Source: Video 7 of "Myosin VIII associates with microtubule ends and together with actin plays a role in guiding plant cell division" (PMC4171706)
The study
The authors use live imaging and genetics, mainly in the moss Physcomitrella patens, to test whether class VIII myosins (actin-based motors) and actin have a role in plant cell division. Plant cells divide with a phragmoplast, a microtubule-based structure that directs vesicles to the new cell plate. Moss protonemal cells divide without a preprophase band.

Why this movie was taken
It is part of the basic description of one myosin VIII, Myo8A, in an untreated protonemal apical cell. The cell comes from a line lacking all five native myosin VIII genes and expressing Myo8A fused to three GFPs, plus mCherry-tubulin to show microtubules. Three panels, left to right: Myo8A-GFP (grey), mCherry-Tub (grey), merge (Myo8A green, tubulin red). Large globular structures in the GFP channel are autofluorescent chloroplasts. Spinning disc confocal, maximum projections of z-stacks, one per minute; the printed clock runs from 0 to 24 min. Scale bar 5 µm.

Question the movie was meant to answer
Where is Myo8A relative to the microtubules and the cell edge as an apical cell divides, and does its distribution change over time?

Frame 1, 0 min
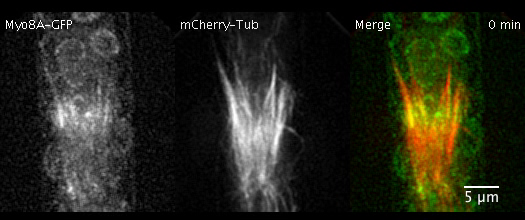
The system is a moss protonemal apical cell, the tip cell whose repeated divisions extend the filament. A spindle first separates its chromosomes. Microtubules between the daughter nuclei then form a phragmoplast, which guides vesicles into a cell plate that grows outward to the parental wall. Without a preprophase band, the cell needs other cues to steer that plate. Myosin VIII, moving on actin, is a candidate. Here Myo8A-3xGFP is the only myosin VIII present, so its position relative to mCherry-tubulin and the cell edge can be followed through division.

The cell is now in mitosis, with no phragmoplast yet. Its microtubules form a long spindle along the cell axis, with thick bundles splayed at one end and narrowing toward the other. Chromosomes are unlabelled, so metaphase and early anaphase cannot be told apart. The spindle leaves a gap to the cell edge, crossed on one side by a thin, curved microtubule bundle.

Myo8A is already on the spindle, but unevenly: short streaks overlap the bundles in one half, with weaker spots toward the opposite end. The rings outside are chloroplasts. No distinct Myo8A band marks the cortex, though a faint one could be lost in the noise.

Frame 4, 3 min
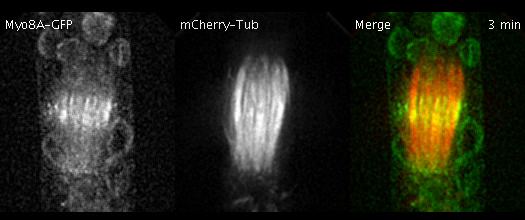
The cell is turning its spindle into an early phragmoplast, and Myo8A is gathering where the two halves of the array meet. Over three minutes the splayed bundles and stray polar microtubules disappear, leaving a compact, blunt-ended barrel of parallel microtubules. This fits late anaphase, with microtubules lost at the poles while those between the separating chromosomes are kept, though the chromosomes remain unlabelled.

Myo8A sharpens into a band of short streaks along the bundles, already clear by 1-2 min. The band hardly moves; the remodelled array becomes centred on it, so what I described as one half of the spindle was probably the future midzone. Plus ends overlap there in other phragmoplasts, and moss myosin VIII is known to associate with plus ends (PMC6747500), so Myo8A probably sits near those ends. Actin is unlikely to be needed, because a similar band forms in a latrunculin B-treated cell from the same study.

By 3 min, Myo8A spots also lie beyond the barrel's sides, level with the band and reaching toward the cell edge, where tubulin is faint. They may mark the path to the cortical division site, but the plate has not visibly started to expand.

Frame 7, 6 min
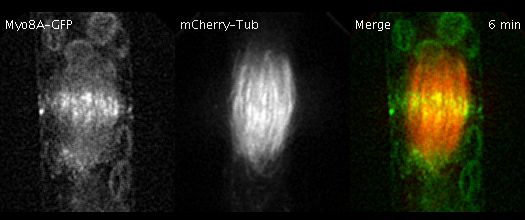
The cell now has Myo8A at its edge, level with the midzone, before the phragmoplast gets there. At 3 min the outlying spots lay mostly between the barrel and the edge; by 6 min a bright spot sits at the edge on one side and weaker ones lie opposite, with a gap in tubulin between them and the array. In projection, these could be parts of a cortical ring. Myo8A probably marks the site where the plate will attach, perhaps held there by actin, although actin is unlabelled and delivery cannot be told from local recruitment.

The phragmoplast is becoming barrel-shaped, swelling modestly at its middle. Separate bundles bow out along its flanks at 4-5 min, then lie closer to the main array by 6 min, which could reflect new peripheral microtubules being incorporated. Midzone Myo8A stays at the array's middle as both shift about 1 µm along the cell, and turns from streaks into dots, possibly because it is gathering on plate-forming vesicles. Myo8A-GFP dots also sit by the array's end at one pole; similar dots were near that spindle pole at 0-1 min, so they have probably followed it inward. Their role is unclear.

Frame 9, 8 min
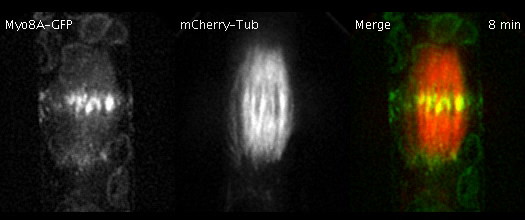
The phragmoplast is compacting and focusing its midzone, and most of the change comes between 7 and 8 min. Myo8A condenses from a broad, dotted band into a thinner, zigzag row of bright clumps, several of them sitting on microtubule bundles, and brightens there by about 40% relative to the chloroplasts. In moss phragmoplasts generally, the overlaps between opposing plus ends shorten as the array matures. If Myo8A sits near those ends, bundles focusing at slightly different levels could give this row. Vesicles fusing into an early, uneven plate could also explain it, but membrane is unlabelled.

The phragmoplast is not yet expanding: its core loses about a quarter of its width, from 8.4 to 6.4 µm, and lengthens slightly as its microtubules merge into coarser bundles with clearer gaps, while a few faint ones remain outside on one flank.

Myo8A stays at the cell edge as shifting spots. At 7 min, a short row nearly bridges the phragmoplast and the edge on one side, probably along actin. By 8 min the spots look weaker, mostly because the display is scaled to the brighter midzone; compared with the chloroplasts they hold nearly steady on one side and weaken on the other.

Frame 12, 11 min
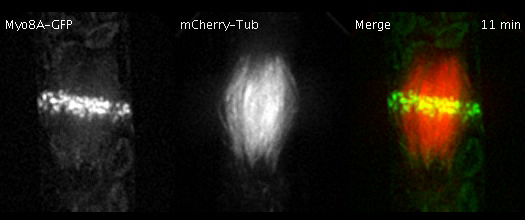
The cell now has Myo8A across almost its full width, while the phragmoplast is only beginning to expand. The midzone clumps break up into a dense band of small dots, and from 10 min spots fill the gaps on both sides, faster on one. By 11 min the band nearly joins the two edges, with its outer parts lying beyond most of the tubulin. Relative to the chloroplasts, the edge spots more than double from 8 to 11 min, so Myo8A is probably accumulating there.

The spots may lie on actin linking the phragmoplast to the cortex, where myosin could help guide the array. Alternatively, a cortical ring passing above and below the array would also project as a continuous band.

The phragmoplast leans and reaches about 15 µm long at 9 min, then becomes more symmetrical and shortens to about 12 µm by 11 min, so microtubules are probably being lost at its nucleus-facing ends. Bundles bow outward on both flanks, widening its middle, probably through new peripheral microtubules. The Myo8A band ends slightly tilted. The Myo8A-GFP dots near one pole keep their brightness to about 10 min and are only a little fainter by 11 min.

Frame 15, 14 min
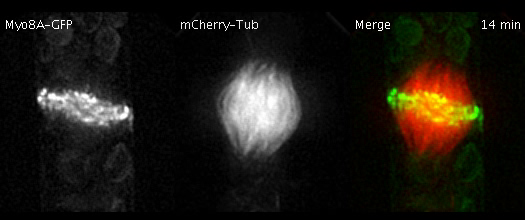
The phragmoplast is now expanding toward the Myo8A already at the cell edge. Its array keeps shortening along the cell axis, from about 12 to 10.5 µm, and widens by about 2 µm, mostly from 12 to 14 min. This fits loss of microtubules at the outer, nucleus-facing ends while new ones probably form at the periphery. Only narrow gaps to the edges remain, where Myo8A condenses into bright patches.

The division plane is also tilting: the Myo8A band slants more, and microtubule bundles lean with it, so the whole array is probably rotating. Moss filament cells often build oblique cross-walls, although early tilts can also be corrected.

The midzone band broadens and, by 14 min, opens into an ellipse with a dimmer middle and brighter margins. This probably shows a tilted disc or ring seen obliquely, with Myo8A concentrating near the plate's growing rim. It strengthens the ring explanation for the band at 11 min, but doesn't rule out linking actin. Myo8A summed across the plane hardly changes, so the dimmer middle may mostly be the same protein spread over a more open disc, rather than loss. Tubulin shows no central clearing.

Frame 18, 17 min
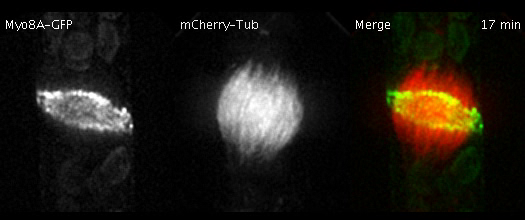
The cell now has Myo8A in a nearly complete ring around the division plane, with a weaker, finely dotted pool filling the middle. The ellipse opens steadily from 14 to 17 min, its margins sharpening into rows of dots while the bright midzone streaks fade into an even haze. Relative to the chloroplasts the middle dims by only about 15%, about what the more open ellipse would give, while the perimeter brightens a little. Myo8A is therefore gathering at the perimeter, but loss from the central plate is not yet clear.

The ring joins the edge patches and extends slightly past the tubulin, so it may be partly the cortical ring seen obliquely, not only the plate's rim as I favoured at 14 min. The two may be merging as the phragmoplast approaches.

The phragmoplast keeps expanding at about 0.5 µm per minute, from roughly 10 to 11.3 µm wide, leaving narrow gaps at both edges, and its bundles lean more uniformly. Myo8A already reached both edges, so the ellipse must open through tilting of the plane, growth in depth, or both. Tubulin still fills the array's centre.

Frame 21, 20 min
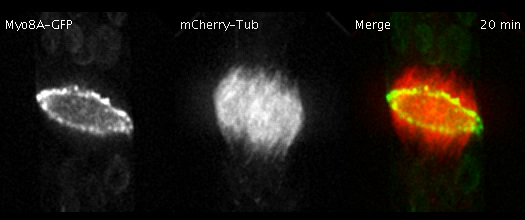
The cell is consolidating Myo8A into one sharp ring at its perimeter, while the phragmoplast slowly closes the remaining distance. Between 17 and 20 min the ring's dotted margins become thinner and more continuous, loose clumps at the cell edge become more compact, and the middle fades. Relative to the chloroplasts the middle loses about a fifth while the rim gains about as much, and the ellipse opens little, so bleaching or tilting alone cannot explain this; Myo8A is probably being retained or recruited at the rim.

The ring already spans the cell and its width hardly changes, which favours a largely cortical location. The plate's growing rim may carry a second pool: in a single-plane movie of another cell from this study, Myo8A sits both at the wall and at the phragmoplast's edge. Here the two can no longer be separated.

The phragmoplast creeps outward on both flanks, gaining about 0.7 µm in width, and keeps its length. Its ends become slanted roughly parallel to the ring, so the microtubules are adopting the tilted plane, whose angle now changes little. Tubulin becomes more mottled but still fills the centre, perhaps because microtubules above and below mask any clearing in projection.

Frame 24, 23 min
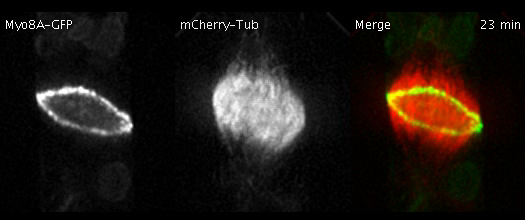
The phragmoplast has nearly reached the edge of the cell, and its microtubules are starting to reorganise where it faces the daughter nuclei. It widens slowly on both flanks, leaving only thin slivers where Myo8A lies beyond tubulin. Its dense body keeps its length, but its straight bundles give way to a finer, wavier texture. Faint wispy microtubules, sparse at 20 min, extend from both ends, clearest by 23 min. They could be leftover phragmoplast microtubules or the first of the daughter cells' interphase arrays.

The array is also beginning to clear at its centre: tubulin there was brighter than along the flanks at 20 min, about equal by 22 min, and about 10% dimmer by 23 min. Central Myo8A dimmed earlier in this projection. In a single-plane movie of another cell from this study, though, central Myo8A and microtubules fade together over about five minutes, so microtubules above and below may have hidden earlier clearing here.

Myo8A's ring keeps its width and tilt as its remaining clumps smooth into an almost unbroken line. This stability supports a cortical ring that the phragmoplast is growing out to meet, although plate attachment cannot be seen without a membrane marker.

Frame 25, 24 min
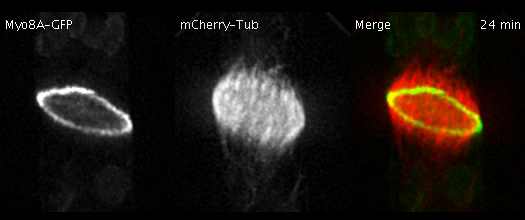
The cell ends the movie in late cytokinesis, with its phragmoplast almost touching a Myo8A ring that barely moves. Over this minute the ring keeps its width and tilt, and its remaining beads blend into a smoother line. On one flank tubulin now overlaps nearly all the edge Myo8A; on the other a small Myo8A cap still lies beyond the microtubules, so contact is probably uneven.

The phragmoplast's wavy texture resolves into parallel bundles with ragged ends, so the finer texture at 23 min may have been partly focus or brief disorder. Longer, thin microtubules now run from one face into that daughter's cytoplasm, mostly near its sides, which modestly favours early interphase arrays over remnants. The centre continues to clear: tubulin there is now about a fifth dimmer than along the flanks, where about 10% was missing a minute ago. The array is thus probably becoming a ring of microtubules around finished plate, though many still cross the middle.

Across division, Myo8A thus shifts from spindle and midzone to the perimeter, reaching the edge well before the microtubules. This fits a role in guiding the phragmoplast, but localisation alone cannot prove it.

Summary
A moss apical cell divides by turning its spindle into a phragmoplast, whose microtubules guide vesicles into a plate that must reach the parental wall. At 0 min Myo8A lies on part of the spindle. By 3 min the array is a compact barrel, with Myo8A banded at its midzone, where plus ends probably overlap. By 6 min Myo8A spots sit at the cell edge, beyond the microtubules, and by 11 min the Myo8A band nearly spans the cell. The phragmoplast compacts at 7-9 min, then shortens from about 15 to 10 µm by 15 min and widens from about 7 to 13 µm by 23 min, as the division plane tilts to about 20°. From 14 to 24 min a perimeter ring sharpens and brightens while central Myo8A dims; central microtubules thin visibly over the last few minutes, and the phragmoplast almost touches the ring. Myo8A thus probably first works among midzone microtubules, then links the expanding array to the cortex. Actin could be part of that link: another movie of the study shows actin between phragmoplast edge and cortex. But a latrunculin B-treated cell still forms a Myo8A band and ring, so actin is not essential for either. Actin, membrane and chromosomes are unlabelled here, so plate attachment and the motor's track are inferred.

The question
Myo8A's distribution changes clearly. It overlaps spindle microtubules at 0 min, then occupies the phragmoplast midzone and also the cell edge at 6 min, ahead of tubulin. At 14 min it spans the cell with bright edge patches beyond the array; at 20-24 min it forms a perimeter ring with a weak central pool, and the microtubules have almost reached it. The movie answers where and when clearly, but only partly whether the ring is cortical, on the plate's rim or both, because projections lose depth and no membrane is marked; a single-plane movie of another cell shows both pools. Timing varies: in another untreated cell of the study, edge Myo8A becomes obvious only at about 9-10 min of its clock. Brightness is scaled separately in each frame, so it has to be judged against the chloroplasts. Localisation cannot show that Myo8A guides the phragmoplast.

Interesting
1. The edge Myo8A is not a fixed landmark. The two sides are roughly level at 6-8 min, but shift about 1.5-2.5 µm in opposite directions by 24 min while the side walls stay straight, so drift cannot explain it. The early spots are scattered over 2 µm or more, which limits precision. The phragmoplast and cortical site may adjust together. The shift is clear, its cause uncertain. Rotating 3D stacks with labelled actin, or laser-cutting one side, could show which leads.

2. Central Myo8A dims before tubulin visibly clears, but it may not really leave first. Up to about 17 min the opening of the tilted disc could explain most of the dimming; from 17 to 24 min the middle loses about 40% relative to the chloroplasts while the ellipse changes little, and tubulin thins over the same period. In a single-plane movie of another cell the two fade together. I am moderately confident they leave nearly together. Single sections with a membrane dye, plus photobleaching of rim and centre, would test this.

3. Myo8A-GFP dots sit by one pole from 0-1 min, follow that end of the array inward, and keep their brightness to about 10 min before fading. In another cell of the study Myo8A also concentrates at one spindle pole, so autofluorescence is less likely than pole-associated myosin or vesicles. Confidence is moderate; imaging untagged cells and co-labelling actin and vesicles would separate these.

